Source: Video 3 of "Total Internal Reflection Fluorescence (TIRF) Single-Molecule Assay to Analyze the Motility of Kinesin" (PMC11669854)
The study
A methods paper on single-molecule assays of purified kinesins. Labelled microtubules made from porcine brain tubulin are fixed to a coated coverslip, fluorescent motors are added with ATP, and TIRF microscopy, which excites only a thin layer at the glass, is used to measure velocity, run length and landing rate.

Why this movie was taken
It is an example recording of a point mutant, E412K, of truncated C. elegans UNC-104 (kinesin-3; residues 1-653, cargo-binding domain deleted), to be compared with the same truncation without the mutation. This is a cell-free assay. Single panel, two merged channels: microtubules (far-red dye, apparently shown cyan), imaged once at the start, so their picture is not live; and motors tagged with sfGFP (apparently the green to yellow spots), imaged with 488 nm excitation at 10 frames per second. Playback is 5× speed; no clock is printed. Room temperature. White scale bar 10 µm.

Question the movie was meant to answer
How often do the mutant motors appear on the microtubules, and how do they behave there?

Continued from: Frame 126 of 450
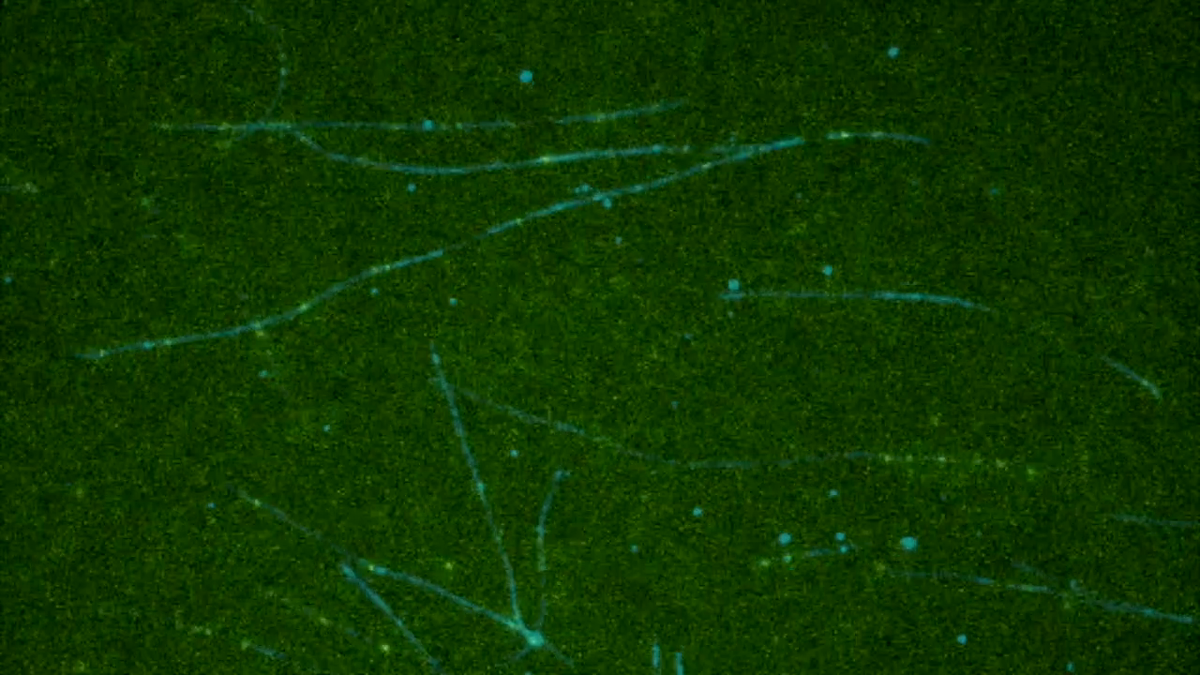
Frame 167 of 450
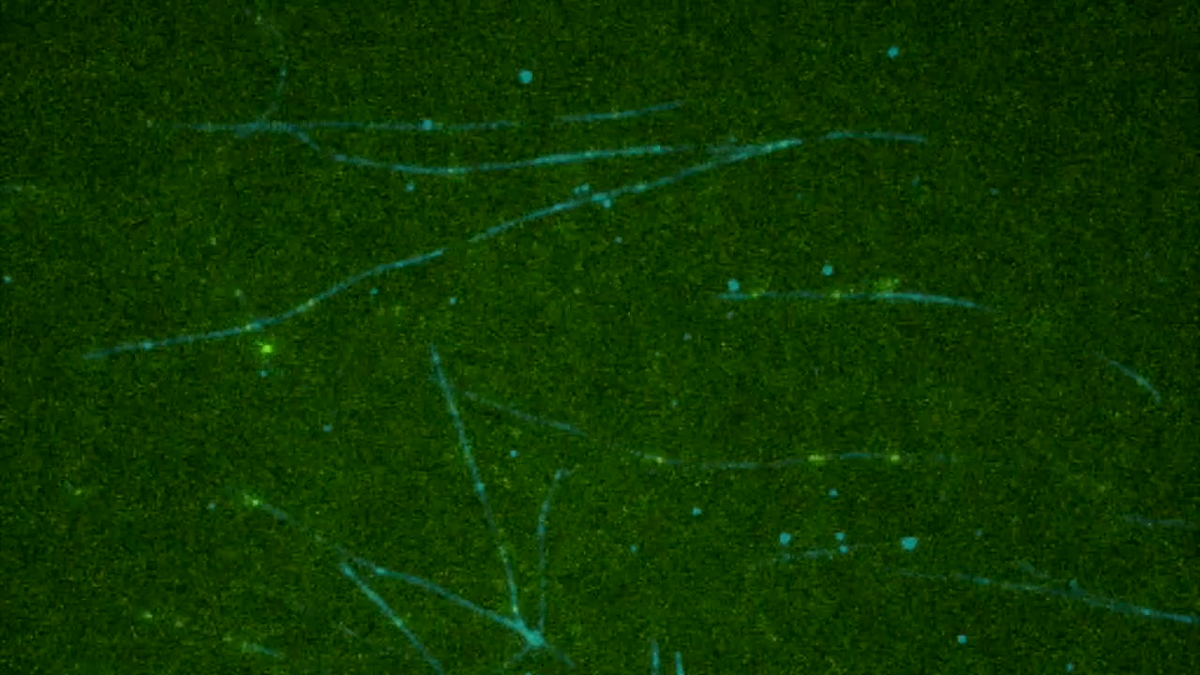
The row of E412K motors on the far stretch of the long curved microtubule breaks up as walkers move on and the two held motors eventually leave. Several fresh runs cross this filament, including one of about 8 µm that takes a motor from beyond the bend toward the far stretch, so the bright, widely spaced spots there now include motors in transit. On the isolated filament a motor walks away from the tubulin aggregates at its near end, a run still under way.

A bright cluster appears just below the long diagonal microtubule and stays in exactly the same place. It lies on or beside a very faint microtubule that crosses there, so it is stuck to that filament or to the glass and is not stepping.

Elsewhere, the outer end of the kinked microtubule is reoccupied and held. On the upper horizontal filament, signal beside a tubulin aggregate flares and fades. A diffuse patch has just appeared beside the isolated filament, possibly another aggregate.

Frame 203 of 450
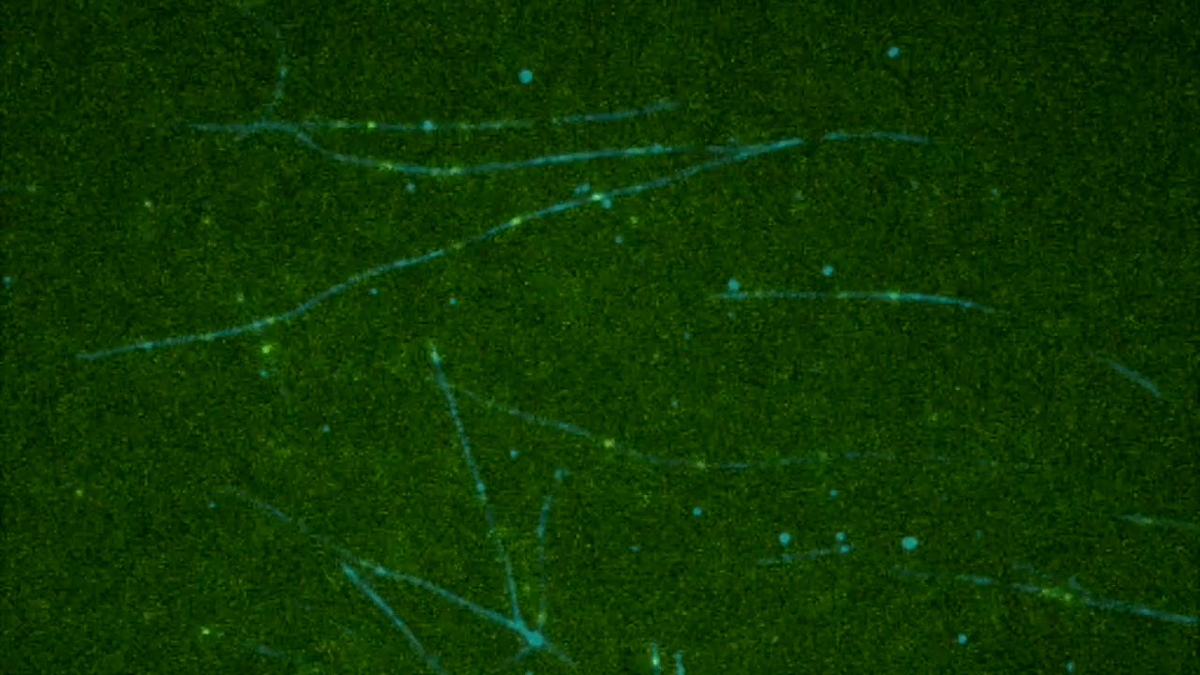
An E412K motor walks out along the near stretch of the long curved microtubule. A bright sfGFP spot starts beside the straight, steep filament and steps outward by about 4 to 5 µm; a spot in line with it carries on at the same speed and now approaches the bend, so this may be one long run whose signal drops out for a few frames. Further along, several more motors walk outward together, covering about 5 µm side by side. All of them go the same way, so the plus end is firmly outward.

Motors also bind and hold on this filament, two of them just beyond the bend, while walkers pass on either side. On the long diagonal filament a spot creeps slowly toward the lower end, several times slower than the ordinary runs there but in the same direction; it may be a small group of motors that partly sticks to the glass. The isolated filament's diffuse patch vanishes quickly, fitting a passing aggregate, and the cluster below the diagonal filament stays fixed.

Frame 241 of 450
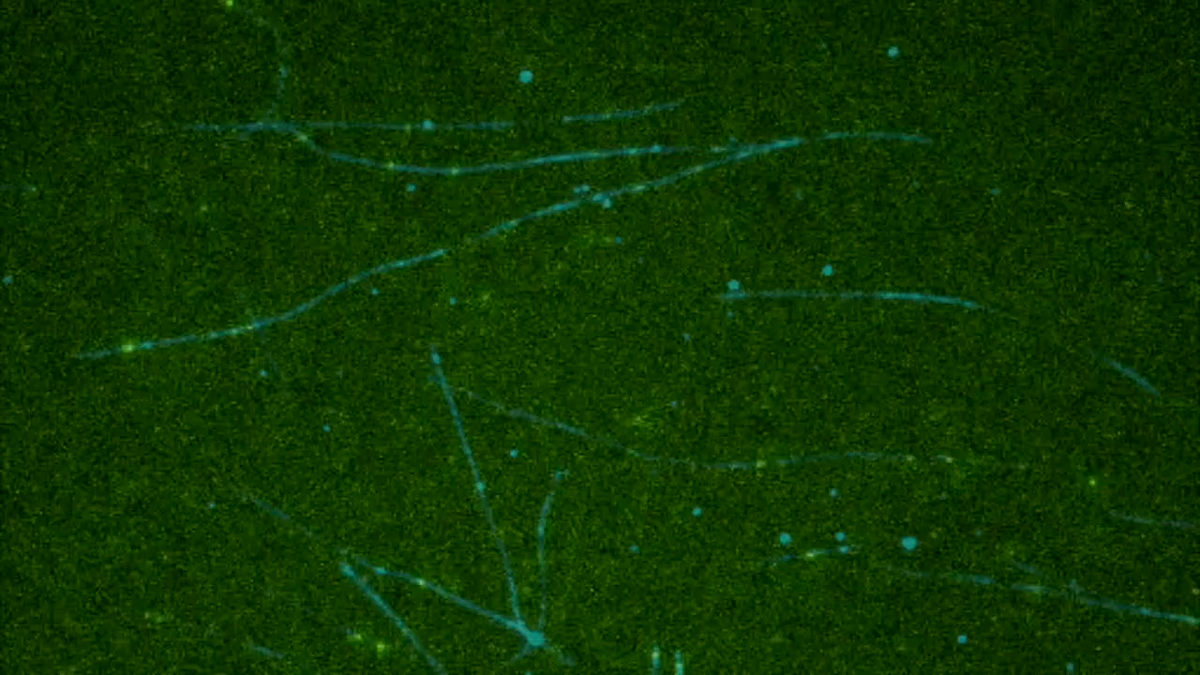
The E412K run on the long curved microtubule continues to the bend and ends beside a motor that was already held there. The walker advances about 6 to 7 µm and its signal merges with the stationary one; both are then lost. Whether the held motor blocked it cannot be told. Other motors walk outward beyond the bend, and a new one binds on the far stretch and holds.

On the small curved filament, sfGFP spots take successively higher positions away from the crossing in two runs of several micrometres, confirming upward traffic. On the long diagonal filament several motors walk toward the lower end, while the slow spot goes on creeping the same way. A bright spot has just appeared near that lower end without a visible approach, probably a landing or a small cluster.

The fixed cluster below the diagonal filament disappears abruptly, so its attachment was probably reversible; bleaching alone would fit a gradual fade better.

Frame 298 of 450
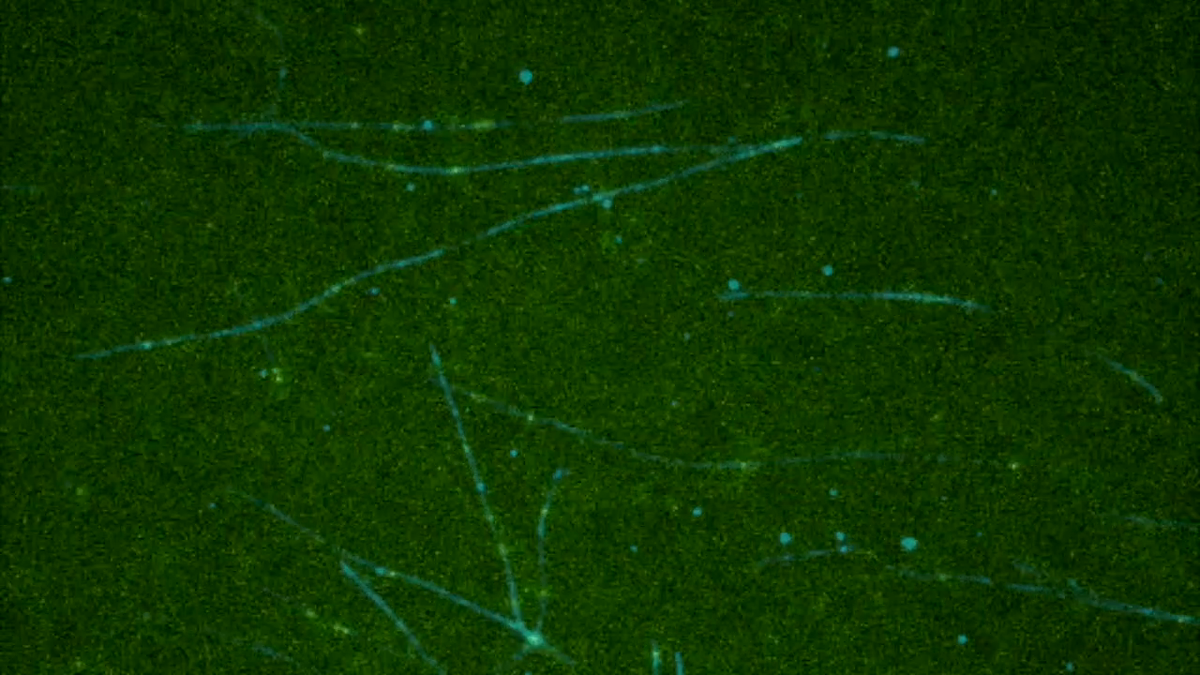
Directed walking dominates several E412K tracks. On the long curved microtubule, motors step outward along the near stretch as a close pair, covering about 8 µm toward the bend; a later one passes through the bend, and others walk outward on the far stretch. Between them sit motors that hold one place for tens of frames.

On the straight, steep microtubule the traffic runs upward. A bright spot in the upper half takes successively higher positions toward the upper tip, and dimmer motors that enter from the crossing follow the same way. The plus end is therefore the upper tip, and the crossing side is the minus end. On the kinked microtubule motors walk inward toward the same crossing, so filaments that meet there carry opposite traffic, one set arriving and the other leaving.

Elsewhere the bright spot at the long diagonal filament's lower end leaves early, and signal beside the upper horizontal filament's tubulin aggregate flares and fades while walkers continue toward the free tip.

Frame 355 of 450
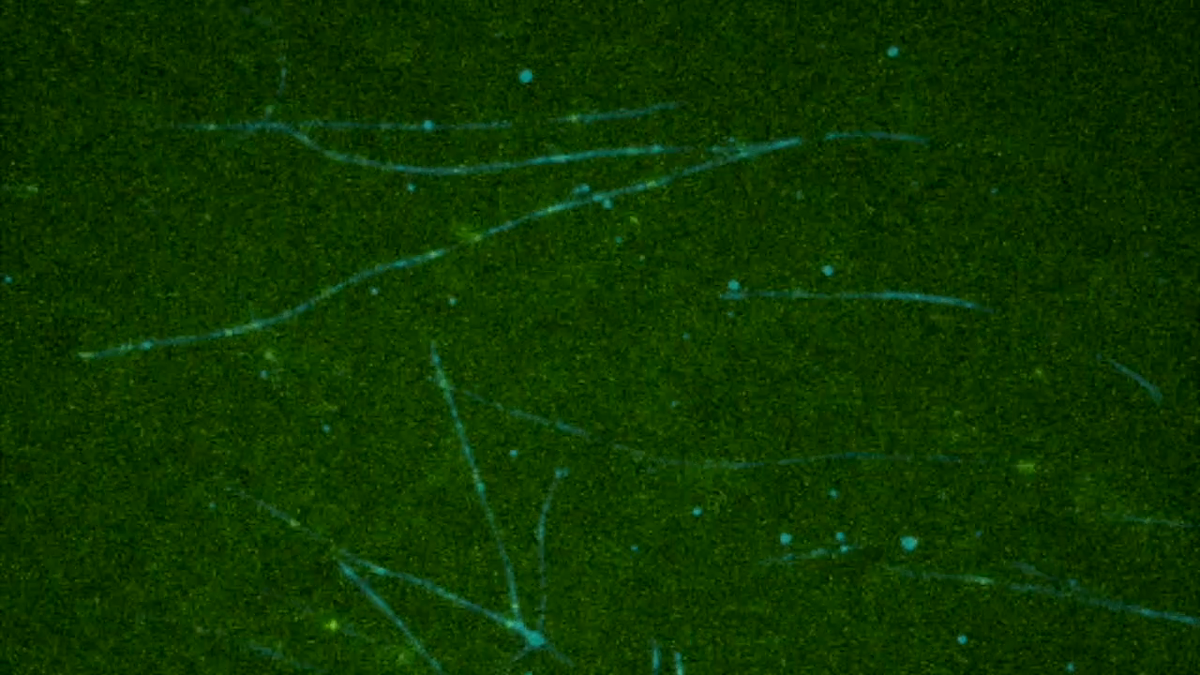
Bright sfGFP spots walk outward on the long curved microtubule, in three separate stretches rather than one unbroken run. One covers about 2 to 3 µm on the near stretch and vanishes between one frame and the next; another bright spot appears about 4 µm ahead a frame or two later and walks on to the bend; a third advances about 5 µm beyond the bend and is lost abruptly. All are somewhat slower than the dimmer motors, which overtake on the same track. Their brightness suggests small groups of motors, perhaps one group that lets go and lands again, which would extend its travel but slow it.

On the long diagonal microtubule, motors walk down to the lower tip and one stays there, as expected at a plus end. Midway along, a bright spot walks in, slows sharply and creeps on in the same direction. A diffuse patch has just appeared beside it, probably an aggregate. On the straight, steep filament motors again walk up to the upper tip, past one that holds midway and is still there.

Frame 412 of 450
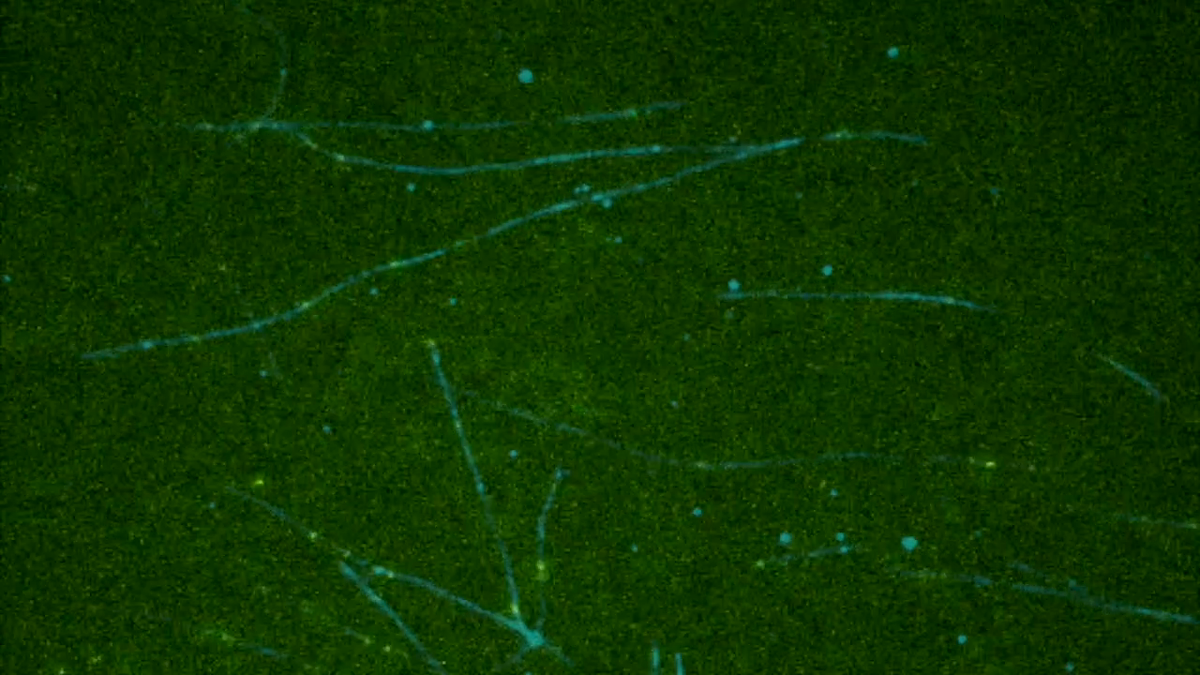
E412K motors alternate between pausing and walking on the same track. On the long curved microtubule a bright spot beyond the bend walks outward, slows almost to a halt, and then moves on briefly before it is lost. Later another holds close to the bend, sets off, and covers about 5 to 6 µm outward. Motors on the far stretch stay in place for tens of frames while walkers pass them, so a pause does not necessarily block the lane.

On the kinked microtubule a motor walks inward from the outer end for several micrometres, and another then holds partway along. The small curved filament gains a held motor near its upper tip and a bright, stationary one lower down. The creeping spot on the long diagonal microtubule continues toward the lower end, with a faster spell midway, so slow and fast movement can belong to one particle.

The long diagonal filament's tip motor leaves. On the isolated filament signal flares and then persists at one place, fitting a motor or small group that stayed bound.

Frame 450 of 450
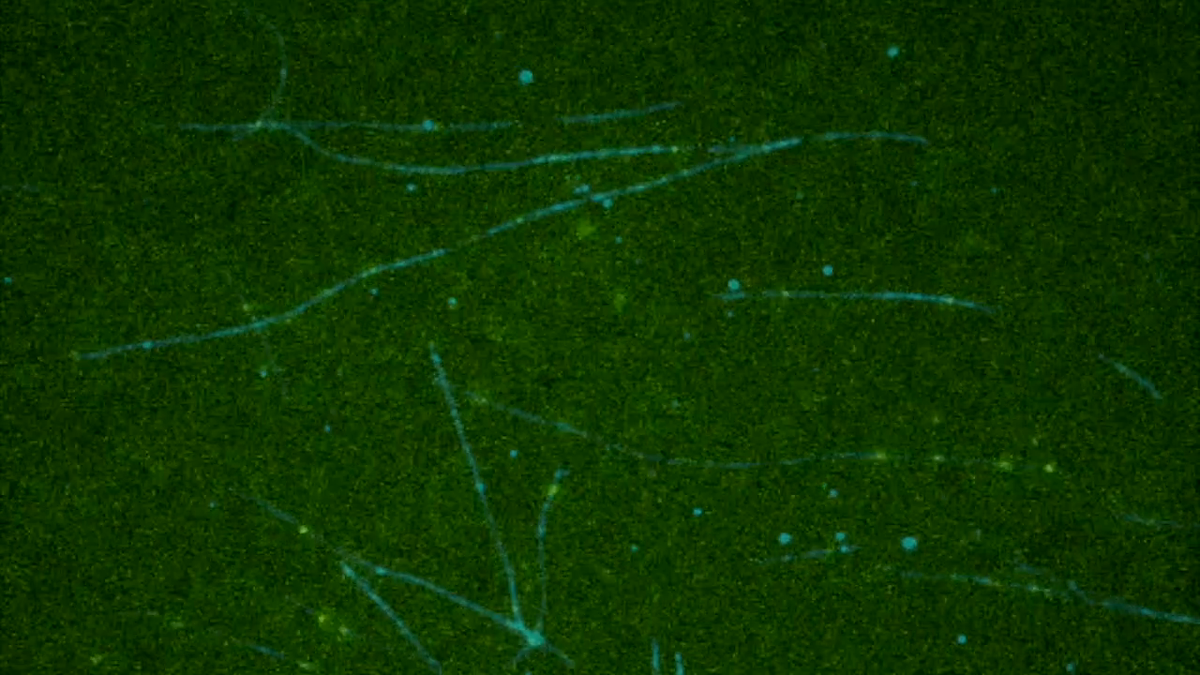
The recording ends with E412K motors still walking on most tracks. On the far stretch of the long curved microtubule a row of at least four sfGFP spots has formed again, mixing motors that were already held there with walkers that step outward into it from beyond the bend. A walker that set out from beyond the bend is still short of the row. Walking therefore helps to fill this stretch, but the held motors show that slowing or tight binding contributes too.

On the kinked microtubule the inner motor keeps its place throughout, and another walks in from the outer end to reach it. The small curved filament's lower motor leaves, and signal returns near its upper tip, the end toward which its motors travel. The slow bright spot on the long diagonal filament creeps on toward the lower end. A diffuse patch below that filament is probably an aggregate.

Both behaviours persist to the end: frequent directed runs and a minority of bright motors that hold in place. Whether E412K raises landing needs the unmutated truncation.

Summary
Purified UNC-104(1-653) E412K motors land on fixed microtubules and walk using ATP. In other work, E412K loosens autoinhibition, shifts the protein from monomers toward dimers and makes processive runs frequent (PMC10945585). Times are frame numbers because the interval is uncertain. Ordinary runs cover about 0.37 µm per frame, or 3.7 µm/s at 0.1 s each. Dimerised KIF1A moves at nearly the same speed per frame in the paper's Video 1, yet about 2.3 µm/s elsewhere (PMC12109325), so the movie frames are probably further apart than 0.1 s.

Runs are under way from frame 1 and continue in every interval, on almost all filaments. Each filament carries one-way traffic, which gives its polarity: outward on the long curved microtubule, up the straight, steep and small curved filaments, inward on the kinked one, and toward the lower end of the long diagonal one. Stationary motors share the tracks throughout, and probable aggregates come and go, mostly without following them.

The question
The mutant motors appear often and mostly walk. On about 370 µm of filament, automatic tracing found roughly 300 run segments in the expected directions and fewer than 20 the other way; long or broken runs may be counted more than once, so this is not a landing rate. A minority of bright motors hold in place for tens of frames, such as the one midway along the isolated filament (frames 1 to about 56).

In the unmutated truncation (Video 2), the same tracing found only three fast runs on about 275 µm, alongside stationary spots and brief contacts. The two movies therefore support more frequent processive walking with E412K. Motor concentration and display settings may differ, dimmer and shorter runs are easily missed, and this is one field each. A published comparison found more landing and longer runs at unchanged velocity (PMC10945585).

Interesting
1. Walkers and long-held motors share the same lattice, and walkers often pass the held ones. The held motors could be monomers, damaged or tightly bound; in other work E412K is about half monomer at nanomolar concentration (PMC10945585). That both exist is secure; the cause is a guess. Test by photobleaching step counts on held and walking spots.

2. Some bright spots move slowly in the same direction as the fast traffic: one creeps along the long diagonal microtubule from about frame 155, another from about frame 327. Several linked motors, some stuck to glass or to the lattice, could produce drag. The slow movement is secure, the cause moderate. Test by plotting speed against brightness at several motor concentrations.

3. Motors linger and gather at plus ends, as at the small curved filament's upper tip (frames 117–121) and the long diagonal filament's lower tip (about frames 334–379), but these gatherings are short-lived. Release at the end is probably quick; confidence is moderate. Test with polarity-marked microtubules and end dwell times.

